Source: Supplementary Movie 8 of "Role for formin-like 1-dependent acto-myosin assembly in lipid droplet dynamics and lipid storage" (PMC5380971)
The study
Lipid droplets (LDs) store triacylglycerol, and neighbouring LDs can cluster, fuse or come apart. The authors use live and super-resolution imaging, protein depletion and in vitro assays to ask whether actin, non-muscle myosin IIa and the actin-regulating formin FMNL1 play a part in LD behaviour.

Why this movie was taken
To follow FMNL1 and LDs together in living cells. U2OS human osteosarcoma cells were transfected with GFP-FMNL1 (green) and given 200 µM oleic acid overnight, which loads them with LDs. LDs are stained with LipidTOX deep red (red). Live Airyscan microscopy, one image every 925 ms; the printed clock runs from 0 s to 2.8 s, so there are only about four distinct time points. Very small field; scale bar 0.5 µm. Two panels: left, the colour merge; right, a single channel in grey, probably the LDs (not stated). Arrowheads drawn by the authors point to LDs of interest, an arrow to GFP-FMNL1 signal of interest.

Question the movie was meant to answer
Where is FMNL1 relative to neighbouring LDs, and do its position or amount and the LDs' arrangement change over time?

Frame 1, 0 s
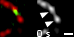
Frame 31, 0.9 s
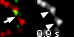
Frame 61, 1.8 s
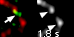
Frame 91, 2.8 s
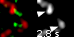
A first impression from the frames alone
The FMNL1 band stays put while both droplets leave it, and its outer focus is already there before parting. Seen: a faint FMNL1 focus beside the bright patch is present at 0 and 0.9 s, while the LipidTOX bridge still exists. It stays within roughly 0.1 µm of its place through 2.8 s and brightens strongly by 1.8 s, as the contact is lost. Over the same time the terminal droplet travels about 0.4 µm, and the neighbour slides partly off the band. Inference: FMNL1 may be held by a non-lipid scaffold such as cortical or droplet-associated actin, with part of the parting site marked in advance. A protein bound only to the droplet surface would be expected to travel with its droplet. Caveat: with 925 ms sampling, signal could be lost and replaced in place, and focus could explain the brightening.

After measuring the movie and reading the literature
Formin patch stays put as fat droplet leaves
In one filmed parting of two fat droplets, a patch of the actin-building protein FMNL1 at their contact barely moved while the end droplet travelled about 0.4 µm away, but in two other filmed partings a patch moved with the droplet it touched.

The decisive tests of anchoring, FRAP or photoconversion with an actin label, cannot be done on these files. The test that could be done, patch movement in the frame of each droplet, gave a mixed answer.

Lipid droplets that touch can come apart, and the source paper proposes that FMNL1 seeds actin where they part. The first reader noticed an FMNL1 band that stays put while both droplets leave, with a second focus already there, and suggested a non-lipid scaffold.

This movie is one event in four images. The end droplet travels 405 nm and the neighbour 146 nm, while the inner and outer parts of the patch each move less than 40 nm net. Image matching recovers the droplet's movement, so a moving patch would have been detected. The outer focus brightens about threefold by 1.8 s, when the lipid neck is gone. Before that it is faint, with a coincidence chance of about 5%.

Several measurements limit the claim. The inner end overlaps the neighbour throughout. The patch's centre of signal moves outward by 93 nm as the inner part dims and the total stays about level, with clipping in the first image. Background foci that can be linked also take small steps, though the linking favours them.

Across clips, the patch is steadier in the image than relative to either droplet in 3 of 4, from 2 of 3 clusters. At parting this holds in 1 of 3 measured: in the last parting of Movie 10 the patch moves 222 nm and stays with the retained droplet, and in Movie 12 it partly follows the lower droplet. I had preferred binding to the retained droplet; Movies 8 and 11 went against that, so I now rate it slightly below a holding structure outside the droplets. Neither is established, and exchange within 925 ms remains open. Isolated droplets nucleate FMNL1-dependent actin, so some FMNL1 is probably droplet-bound.

The paper already prints these frames in Fig. 4d. Fig. 4g counts FMNL1 as present before and during parting in nearly all positive sites, and its cartoon leaves the focus between droplets; the Discussion suggests that FMNL1 defines the site. The nearest other work opened reports formin-made actin marking fission sites of mitochondria, endosomes and lysosomes. What is left is a displacement measurement on few events, of low interest.

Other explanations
1. FMNL1 stays on the retained droplet's surface, whose centre shifts because it rolls or deforms. This was my first choice and the added test went against it in Movie 8 (31 nm in the image, 115 nm in the neighbour's frame) and Movie 11 (65 against 101 nm), and for it in Movie 10's final parting and Movie 12. Also for: overlap with the neighbour to the end. Movie 11 step correlations with the left droplet, 0.16 and -0.49, speak against it. Droplet centres, not surfaces, were tracked. About 0.35.
2. Loss and replacement in place within 925 ms. For: foci appear and vanish between images; 37 of 74 background foci in Movie 11 could not be linked. Against: the same two positions in four images. About 0.2; it can also combine with the other readings.
3. Focus change, stage drift or an unrelated focus. Against: inner and outer signal change oppositely; droplets move in different directions while a top-edge green focus stays near (16,0-1) in images 2-4. About 0.05 for the whole effect; about 0.2 for the early faint focus alone.

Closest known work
Nearest: PMC5380971 (source; opened). Same event, FMNL1 present before parting, cartoon of the focus left between droplets. Left as new: only the displacement measurement, and it does not hold in every parting.
PMC11245118 (opened, passages): actin made by ER-anchored formin INF2 appears at mitochondrial, endosomal and lysosomal fission sites before fission. Same kind of marking; different formin, organelles and anchoring; no droplets in the passages read.
PMC11378572 (opened, passages): FMNL1 recruited before Arp2/3 in cortical waves; active Cdc42 and constitutively active FMNL1 waves can run without actin waves. Membrane or GTPase recruitment is an alternative to actin anchoring.
PMC4574297, PMC4755738 (search abstracts only): Spire1C/INF2 and actin in mitochondrial fission.

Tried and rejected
Not possible here: FRAP or photoconversion, an actin channel, z-stacks, formin inhibition. Each is needed for the scaffold claim.
My first explanation (patch bound to the retained droplet) was tested in a check and was not upheld in Movies 8 and 11, so it is now a rival.
My first statement that Movie 10's patch held still during the whole departure was too strong: the droplet had moved about 0.35 µm by 5.6 s, and the patch then moved about 0.2 µm.
Net FMNL1 accumulation at parting: not seen in Movie 8. Stage drift and repeated images: not the cause. Special immobility of contact patches: not shown, as linked background foci take similarly small steps. Script crash in a check was redone in a check.

